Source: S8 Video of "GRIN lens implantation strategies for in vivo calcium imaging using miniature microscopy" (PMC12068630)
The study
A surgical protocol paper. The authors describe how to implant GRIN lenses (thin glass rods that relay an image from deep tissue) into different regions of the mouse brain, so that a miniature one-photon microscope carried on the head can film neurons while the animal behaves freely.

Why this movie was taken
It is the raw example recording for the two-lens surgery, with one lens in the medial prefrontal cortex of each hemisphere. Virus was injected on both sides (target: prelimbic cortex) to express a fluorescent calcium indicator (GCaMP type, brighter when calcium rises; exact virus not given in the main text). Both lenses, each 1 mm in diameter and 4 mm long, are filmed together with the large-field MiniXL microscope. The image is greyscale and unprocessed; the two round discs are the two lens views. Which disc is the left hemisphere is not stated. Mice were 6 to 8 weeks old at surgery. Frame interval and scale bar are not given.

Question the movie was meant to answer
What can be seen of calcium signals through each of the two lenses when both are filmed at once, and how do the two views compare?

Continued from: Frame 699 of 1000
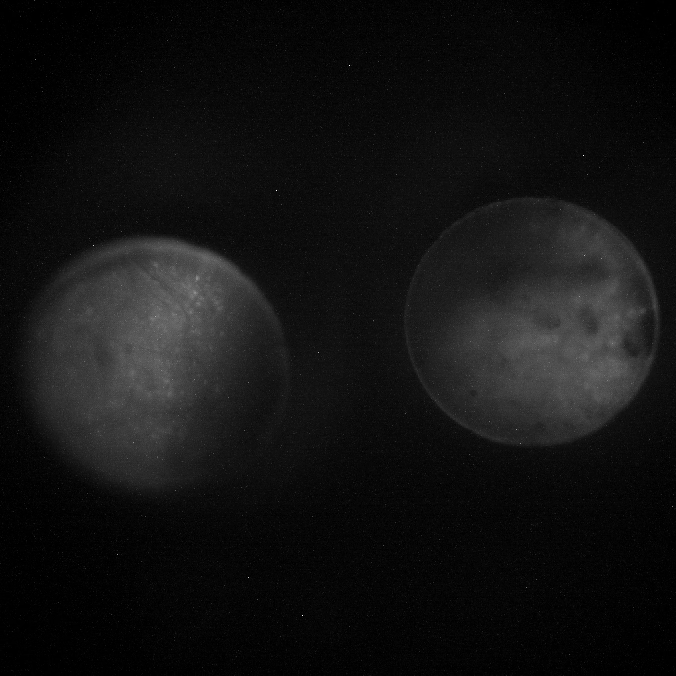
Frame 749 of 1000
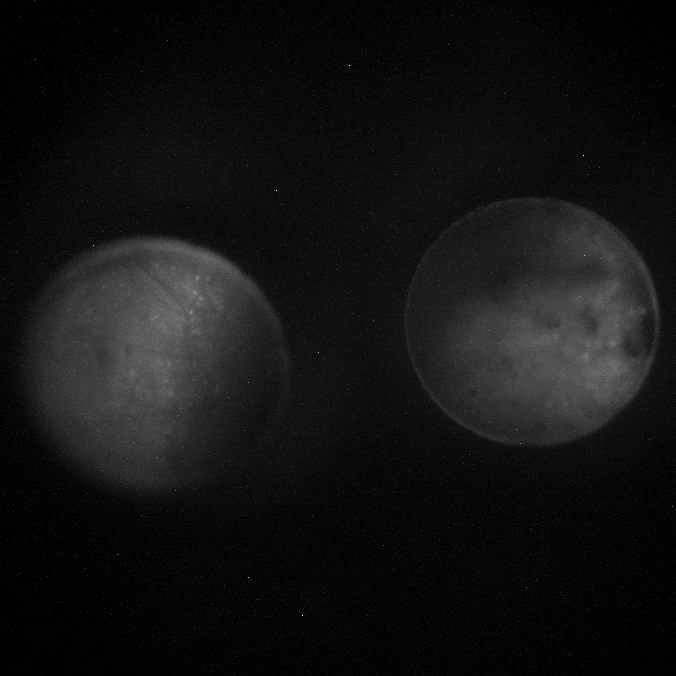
Small local groups of prefrontal neurons brighten on both sides, without a field-wide burst. In the close-up lens, a short chain of somata between the cluster's inner cells and the vessels becomes distinct, its strongest member peaking around midway and already declining at the end. More cells fade than appear, however, including the cluster cell nearest the rim, so this population loses contrast overall. In the row far along the border, one neighbour fades while the brightest cell holds. Calcium is probably entering the chain while it falls in other neurons. The fine dark vessels run unchanged across the field and the tissue hardly moves, so neighbouring cells differ in activity rather than focus.

Through the other lens, a soma near the outer margin rises steadily from near invisibility, and a few below the dark patches strengthen, some mainly in the second half. The patches stay about equally defined, so renewed firing is the likelier cause. A few cells rising on each side do not establish shared bilateral activity.

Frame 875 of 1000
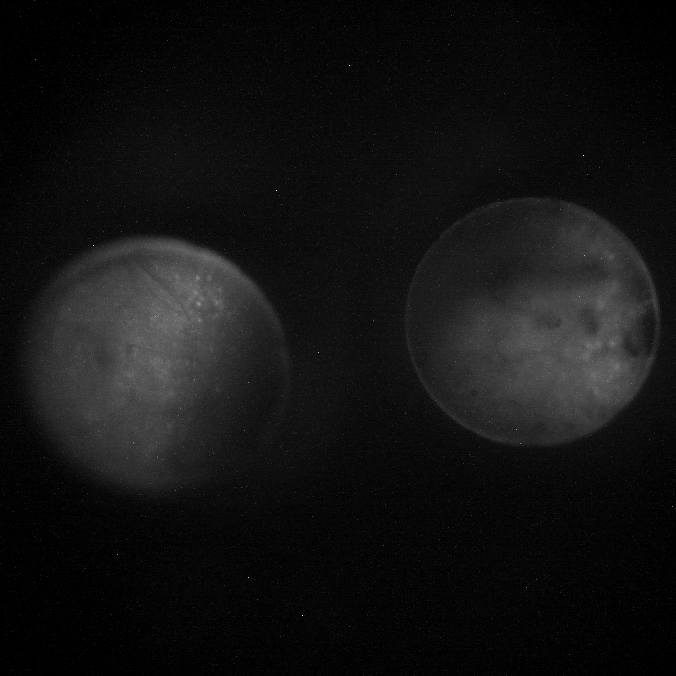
The marginal cluster in the close-up lens passes its activity from one set of neurons to another. Somata at its outer edge brighten by about the first third of the interval, stand out most around two-thirds of the way through and have partly faded by the end. A round inner soma and another just beyond the cluster then become distinct late. The short chain that had just emerged fades. Calcium is probably entering these groups in turn as it falls in the chain. The row far along the border ends weaker, while the isolated cell beside the dim sector sinks to its lowest level and begins to reappear at the very end.

The vessels keep their pattern and the tissue moves by no more than about 2 µm. The broad dark spot gains a little contrast, but a depth change would not easily exchange close neighbours in sequence.

Through the other lens, the soma near the outer margin keeps rising to a peak about two-thirds of the way through, and a small group below the dark patches becomes more even as its weaker members brighten. No shared bilateral burst appears.

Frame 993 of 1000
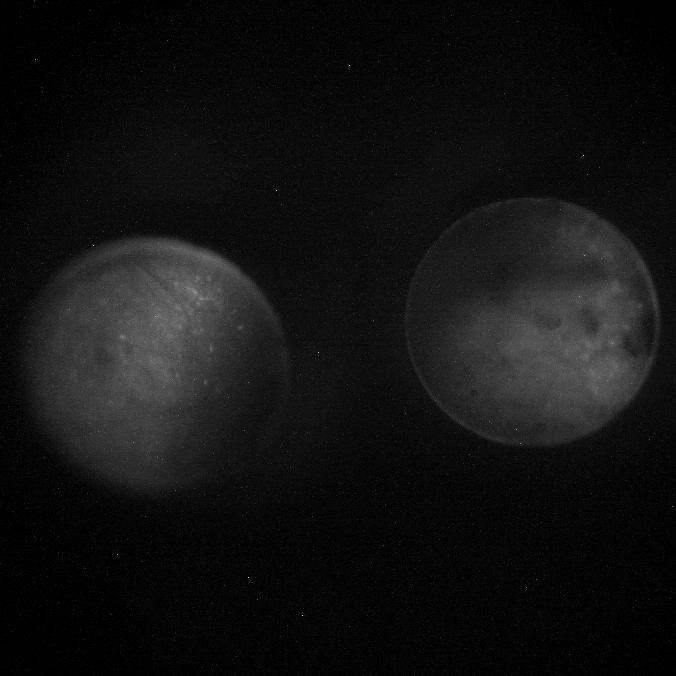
The close-up lens shows one of its broadest changes, as a largely different set of neurons becomes active. The round somata that had just brightened in the marginal cluster fade, and the elongated inner soma that dominated it earlier brightens again. Late in the interval, a neighbouring soma and thin bright strands running from it around a small dark gap rise together, so the strands are probably dendrites or other processes sharing a calcium signal with that cell. Movement blur is unlikely, since cells elsewhere stay compact. The isolated cell beside the dim sector regains its starting brightness, a soma beside the broad dark spot switches on, and another farther into the dim sector appears only near the end. The dim sector therefore contains indicator-expressing cells, so absent viral spread cannot fully explain it.

Staggered onsets fit calcium entering separate neurons. The vessels keep their pattern and position to within about 3 µm, which argues against another tissue layer having come into view.

Through the other lens, the small group below the dark patches brightens to about midway and then weakens, while a few somata toward the outer margin become more distinct and others there dim. This local exchange gives no sign of a shared bilateral burst.

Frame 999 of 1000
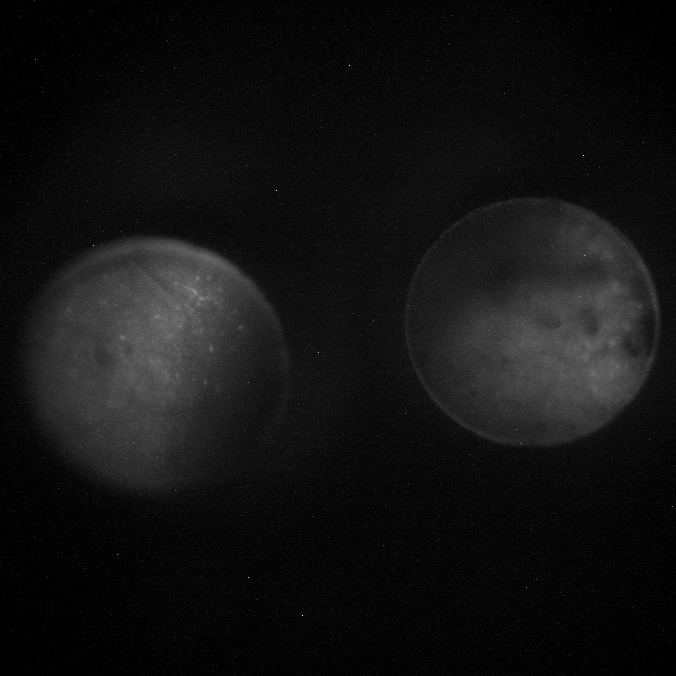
Neither prefrontal population shows a clear new burst over these six frames. In the lens with the crisp marginal cluster, the elongated inner soma and the thin strands beside it remain at nearly the same strength, so they were not single-frame blur. The compact somata beside and inside the dim sector also persist, and the one farthest into it ends a little weaker. That neuron may be starting to clear calcium, but the loss is too small to be sure.

Through the other lens, the blurry somata below the dark patches and toward the outer margin keep their pattern, and the small dark spot low in that field varies no more than image noise allows, so no tissue movement need be invoked.

The recording thus ends with cells resolved on both sides, more crisply on one, and mostly local exchanges. Vessels that stay in place make calcium the likely source of most of these changes, but so short a recording, with no record of behaviour, cannot settle whether the hemispheres ever fire together.

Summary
Prefrontal neurons carrying the calcium indicator brighten when firing admits calcium and dim as pumps and buffers clear it. Both hemispheres contain resolvable cells over a diffuse glow, probably from out-of-focus cells and neuropil. At frame 1, one lens shows a crisp cluster of somata near its margin; the other shows fewer, blurrier cells among dark patches, probably vessels. By frame 263 different cluster members stand out and several border cells have faded. Around 515 one inner soma dominates the cluster, and an isolated cell beside the dim sector, bright at the start, has returned. That cell has faded again by 699 and is bright once more by 999, when thin strands run beside the inner soma and a compact cell has appeared inside the dim sector. In the other lens, the large somata of frame 1 fade by 131; one recovers by 261 and dims by 389, and later gains (515, 749, 993) are mostly in different cells. The vessels keep their pattern and the tissue shifts by no more than about 3 µm, so movement explains little. No field-wide burst occurs.

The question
The movie answers this largely. Both lenses yield cells that change individually while filmed together, so bilateral recording is feasible. The views differ: one resolves dozens of small, crisp somata, whereas cells in the other are about a third wider (roughly 24 against 18 µm) and lower in contrast. Each has a dim sector with few visible cells. The strongest calcium evidence is close neighbours changing in opposite directions between fixed vessels, as in the cluster at 389 and the border row at 649. At most about a tenth of the cells in either view rise together within 20 frames, and the two sides' average changes match no better than chance. So no shared timing is detected, but the recording is too short to exclude it. In related work with this microscope, interhemispheric prefrontal correlation was higher during social interaction than object exploration (PMC12154187); behaviour is not shown here.

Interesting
1. The isolated cell beside the dim sector is bright at frames 1, 515 to 601 and 930 to 999, and near its floor around 325 to 389 and 790 to 830. It is probably one neuron with repeated active periods. Confidence is fairly high, because nearby vessels stay in place while it disappears. A calcium-independent red marker would exclude a residual depth effect.

2. Thin strands appear in the cluster from about 950 and rise together with the soma they adjoin, while the elongated inner soma that dominated at 515 brightens again. They are probably processes carrying the same calcium signal rather than a newly focused layer. Confidence is moderate. Two-photon imaging through the same lens could trace them.

3. Cells rise and fall slowly: in the crisp view, half of a typical rise takes about 50 frames and half of a typical decay about 60. If this recording ran near the 22 Hz of the related bilateral study, which used GCaMP6f (PMC12154187), the decay would take almost 3 s, against about 0.35 s reported for virally expressed GCaMP6f in visual cortex (PMC4177405). The neurons may therefore fire in sustained, tapering bouts rather than brief bursts. Confidence is low: frame rate and indicator are not stated, and video compression blurs fast events. Uncompressed recording with a known frame rate would decide.

